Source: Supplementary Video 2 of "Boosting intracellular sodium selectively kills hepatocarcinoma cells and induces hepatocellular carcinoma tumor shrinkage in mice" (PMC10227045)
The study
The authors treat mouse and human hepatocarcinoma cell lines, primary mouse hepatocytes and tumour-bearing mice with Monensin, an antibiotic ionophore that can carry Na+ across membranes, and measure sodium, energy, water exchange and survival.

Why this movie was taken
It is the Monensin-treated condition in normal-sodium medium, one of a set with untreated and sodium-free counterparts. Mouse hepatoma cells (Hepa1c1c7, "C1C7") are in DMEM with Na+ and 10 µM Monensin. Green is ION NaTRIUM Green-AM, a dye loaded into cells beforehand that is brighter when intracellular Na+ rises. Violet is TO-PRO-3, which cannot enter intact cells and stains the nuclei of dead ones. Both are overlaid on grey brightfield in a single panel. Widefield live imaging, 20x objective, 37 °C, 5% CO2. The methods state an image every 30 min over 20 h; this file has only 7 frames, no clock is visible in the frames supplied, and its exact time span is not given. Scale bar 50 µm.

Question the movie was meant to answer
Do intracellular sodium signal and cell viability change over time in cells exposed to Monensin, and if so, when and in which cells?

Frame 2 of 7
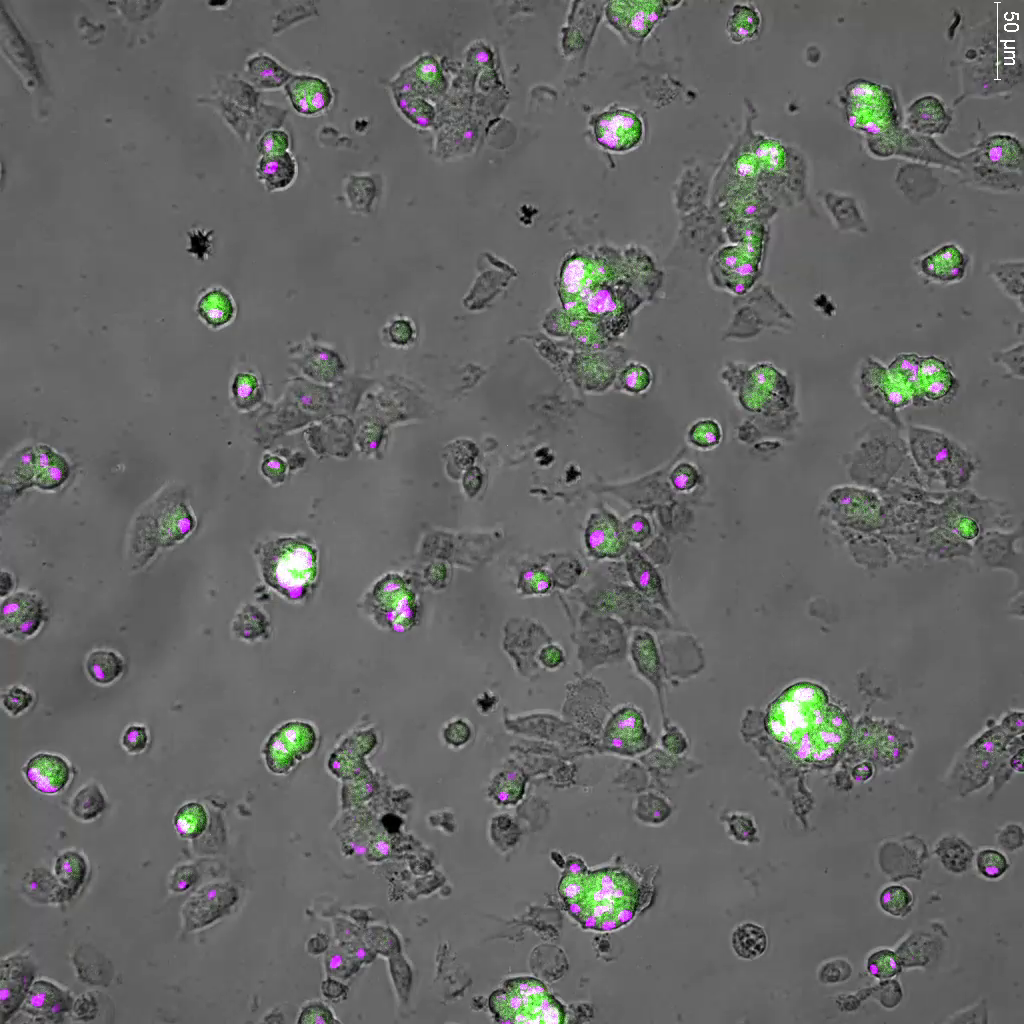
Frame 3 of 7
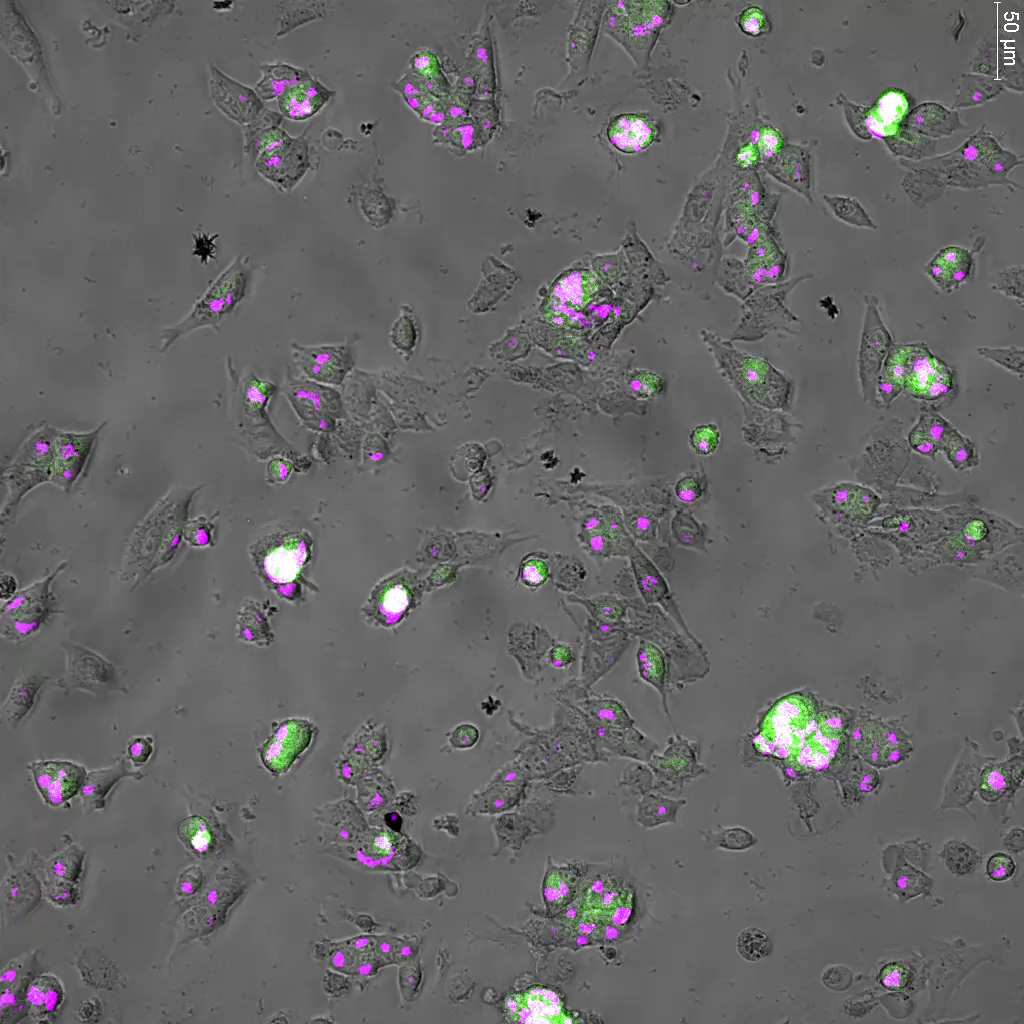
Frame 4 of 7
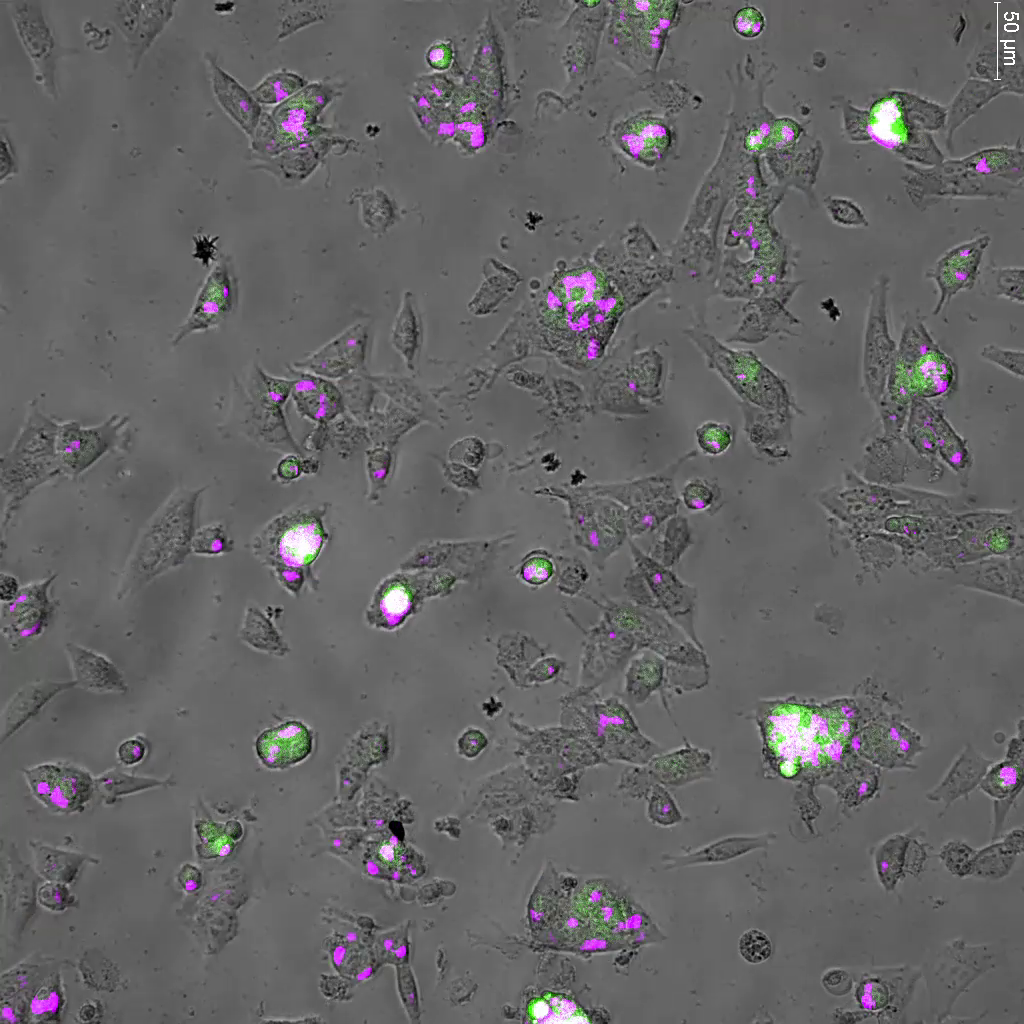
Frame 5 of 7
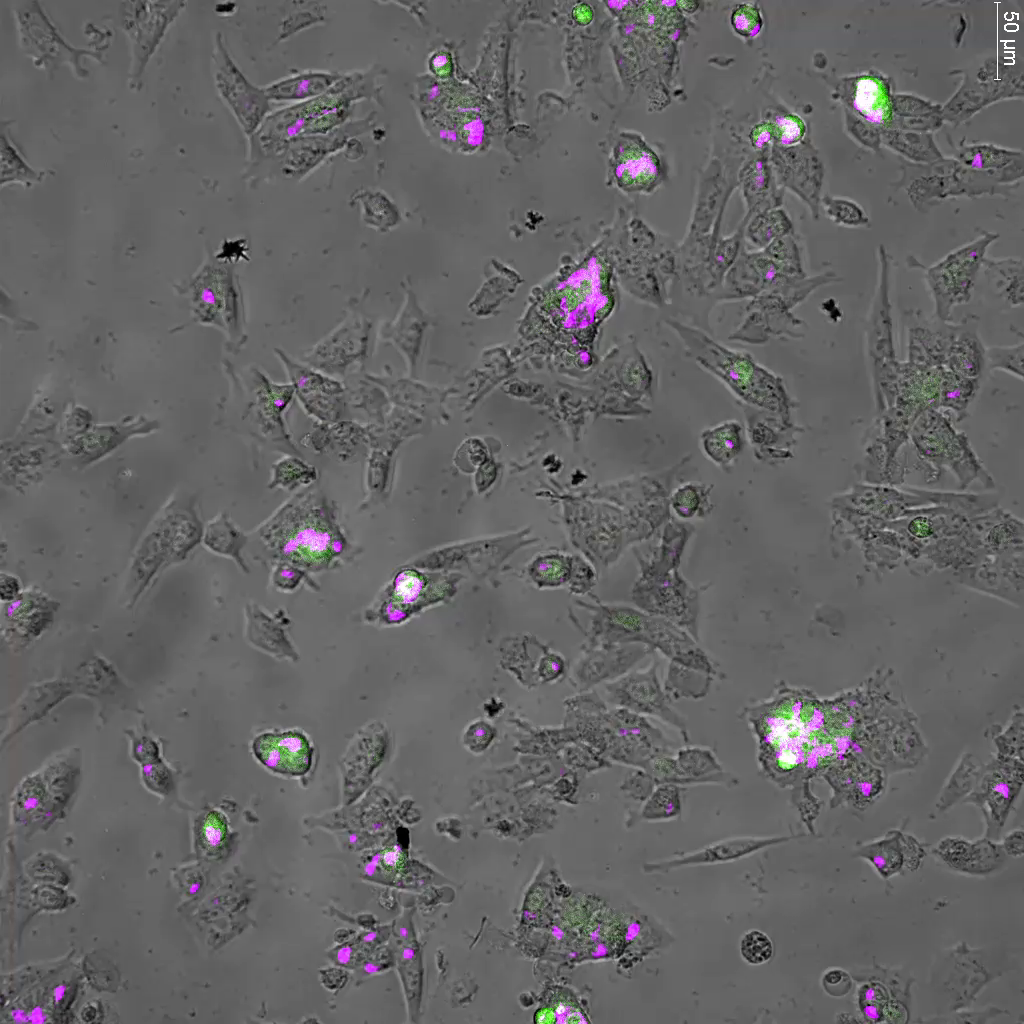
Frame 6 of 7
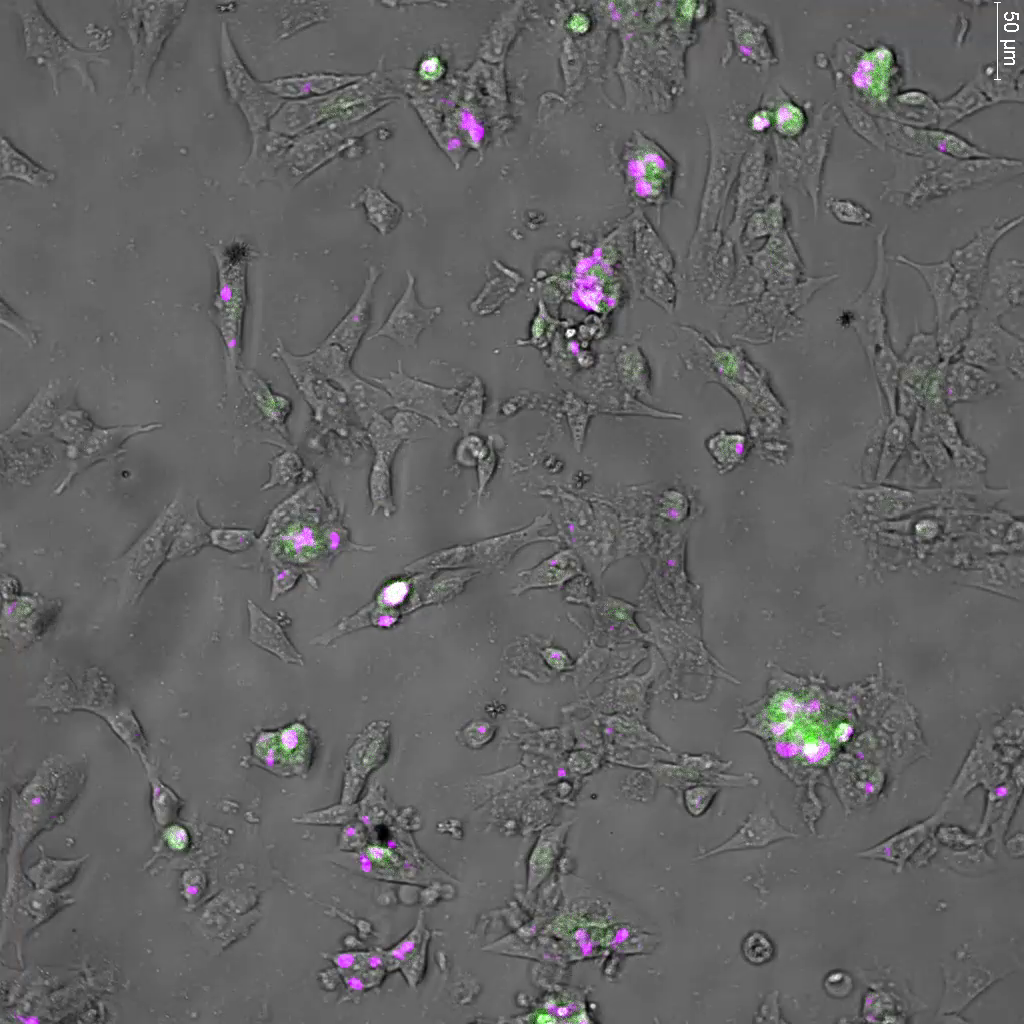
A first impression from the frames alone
Cells gain discrete TO-PRO-3 patches, then lose them while spreading and staying alive. Seen: many cells have no patches in frame 1, carry compact, often off-centre ones in frames 2-3, and have fewer or none by frames 5-7, when they are spread with processes. In the long cluster, a row of spots along the cells in frames 2-4 is nearly gone by frame 6. Known: TO-PRO-3 on the DNA of a dead nucleus should persist, and dead cells do not re-spread. Known from other work: Monensin can raise the pH of acidic compartments and swell Golgi cisternae. Inference: the dye sits in endosomes or lysosomes, or in engulfed debris, and is later expelled, degraded or diluted. A resealed membrane leak is less likely but possible. The notes report that the untreated movie and the sodium-free Monensin movie lack this abundance, which suggests a combined Monensin and Na+ effect, with one field per condition. If so, TO-PRO-3 counts would overestimate death here.

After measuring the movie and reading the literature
Dead-cell dye fades from some living cells
In one movie of mouse liver cancer cells given Monensin, a dye meant to mark only dead nuclei appeared as small patches, and in 8 of 24 randomly sampled patches it then cleared or nearly cleared while the cell spread out, so a violet patch here does not by itself mean a dead cell; where the dye sits and why it goes are untested.

The decisive tests are missing: there is no nuclear or organelle marker, no z information, no second viability dye and no clock, and each condition has one field. What can be said is about fate, not mechanism.

TO-PRO-3 is read in this paper as a stain for dead nuclei. In Video 2 the cells begin rounded and almost without violet (0.04% of the field), reach 1.40% in frame 3 and fall to about 0.6% by frames 6-7. Patches are roughly 6.5 um across, off-centre and often several to a cell.

I then sampled 24 frame-3 patches at random. Eight cleared or nearly cleared while the cell spread or lay flat. Eleven stayed to the last frame, and five could not be scored. The cleanest is #5: an isolated cell with a patch in frames 2-3 that is flat and clean from frame 4. My earlier hand-picked windows gave a higher rate and should not be read as one. Cell A spreads yet keeps its patch, so spreading and clearing are separable.

Clearing is not uniform bleaching, because similar patches persist in the same frames (#11, #13, #21). Frames 1 and 6 are at a different focus and exaggerate low values; the losses relied on are present in focused frames 4-5 or 7.

The idea that Monensin and sodium are jointly needed does not hold. Patches clear from spreading cells without sodium (3 of 4 sites viewed, Video 4) and without drug (2 of 4, Video 1); Video 3 is equivocal. Video 2 has far more patches, but density, clumping and display may differ. Video 5 runs the other way: a patchy, spread cell later rounds and becomes broadly positive.

The best reading is dye-bound material in or on living cells. Debris, surface DNA and endosomes cannot be told apart. Most frame-2 patches (117 of 142) had no stained object nearby in frame 1, but unstained fragments or focus could explain that.

The paper does not report this. Fig. 1c shows a spread patchy cell as death; Supp. Fig. 1 shows only frame 1 of this movie; Fig. 5 and Supp. Fig. 4, cited for TO-PRO-3 permeability, have no TO-PRO-3 channel. Nearest known work is reversible YO-PRO-1 entry (PMC3720895). What is new is patches followed as they clear. The bulk viability data are a separate assay and are not overturned. Confocal pulse and wash-out with a nuclear dye, LAMP1, dextran and DNase would decide.

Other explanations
1. True death of the carrier. For: the 11 of 24 retained patches and Video 5. Against for the clearing ones: cells flatten and lose dye. About 0.10 for clearing patches; not excluded for retained ones.
2. Engulfed or attached corpses/debris (within the best reading). For: dying clumps nearby, known non-professional phagocytosis. Against: 117 of 142 frame-2 patches had no stained object within 40 px in frame 1, but unstained fragments, floating DNA and poor focus in frame 1 would also give that.
3. Endosomal or lysosomal dye (within the best reading). For: discrete, off-centre, transient. Against: about 6.5 um needs a cluster; no marker; not confined to Monensin.
4. Brief membrane opening that reseals. For: known for YO-PRO-1. Against: would favour diffuse or nuclear stain rather than several patches. About 0.10.
5. Dead body lying over or under a living cell and drifting away in widefield. Against: several patches change and fade while the cell stays put (#5, #17, #23). About 0.10.
6. Focus, bleaching or display. Contributes to frames 1 and 6 and to Video 4 frames 1, 6, 7; as sole cause about 0.05, since similar patches persist in the same frames.

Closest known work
Nearest: PMC3720895 (opened): after nanosecond pulses, cells take up YO-PRO-1 without propidium, and cells that do not rupture become impermeable again and look normal. Same: small impermeant dye in mammalian cells that survive the short term. Differs: electric pulses, membrane pores, no patches followed as they clear.
PMC6482146 (opened): propidium iodide on extracellular nucleic acid falsely labels viable adherent bacteria. Same: false dead signal. Differs: bacteria, coat, no clearing.
PMC6695441 (opened): non-professional cells engulf necrotic cells. Same: possible source of DNA. Differs: no viability dye clearing.
PMC3146493 and PMC3966854: abstracts only; Monensin and endosomal vacuoles, and P2X7 dye uptake.
Left as new: discrete TO-PRO-3 patches clearing from followed hepatoma cells that then spread. Ten searches found no such report; that is a limited search.

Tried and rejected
General rule that patches are lost: rejected, 11 of 24 random patches persist and cell A keeps its patch. My first draft's hand-picked 5 of 8 overstated loss: C did not clearly spread and F and H are groups. My first draft's corpse range (366-524) was wrong; it is 248-524 in frames 2-7. My first count of 3 of 4 movies is narrowed to 2 of 4, since Video 5 opposes. Monensin plus Na+ as a requirement: rejected. Uniform bleaching and focus as sole causes: rejected for losses seen in focused frames. Brightfield polarity as a focus score: too crude. Of 24 sample windows, 13 end with 16 px or less, but that automatic count is not used because cells such as #1, #8, #16 and #22 moved out of fixed windows.

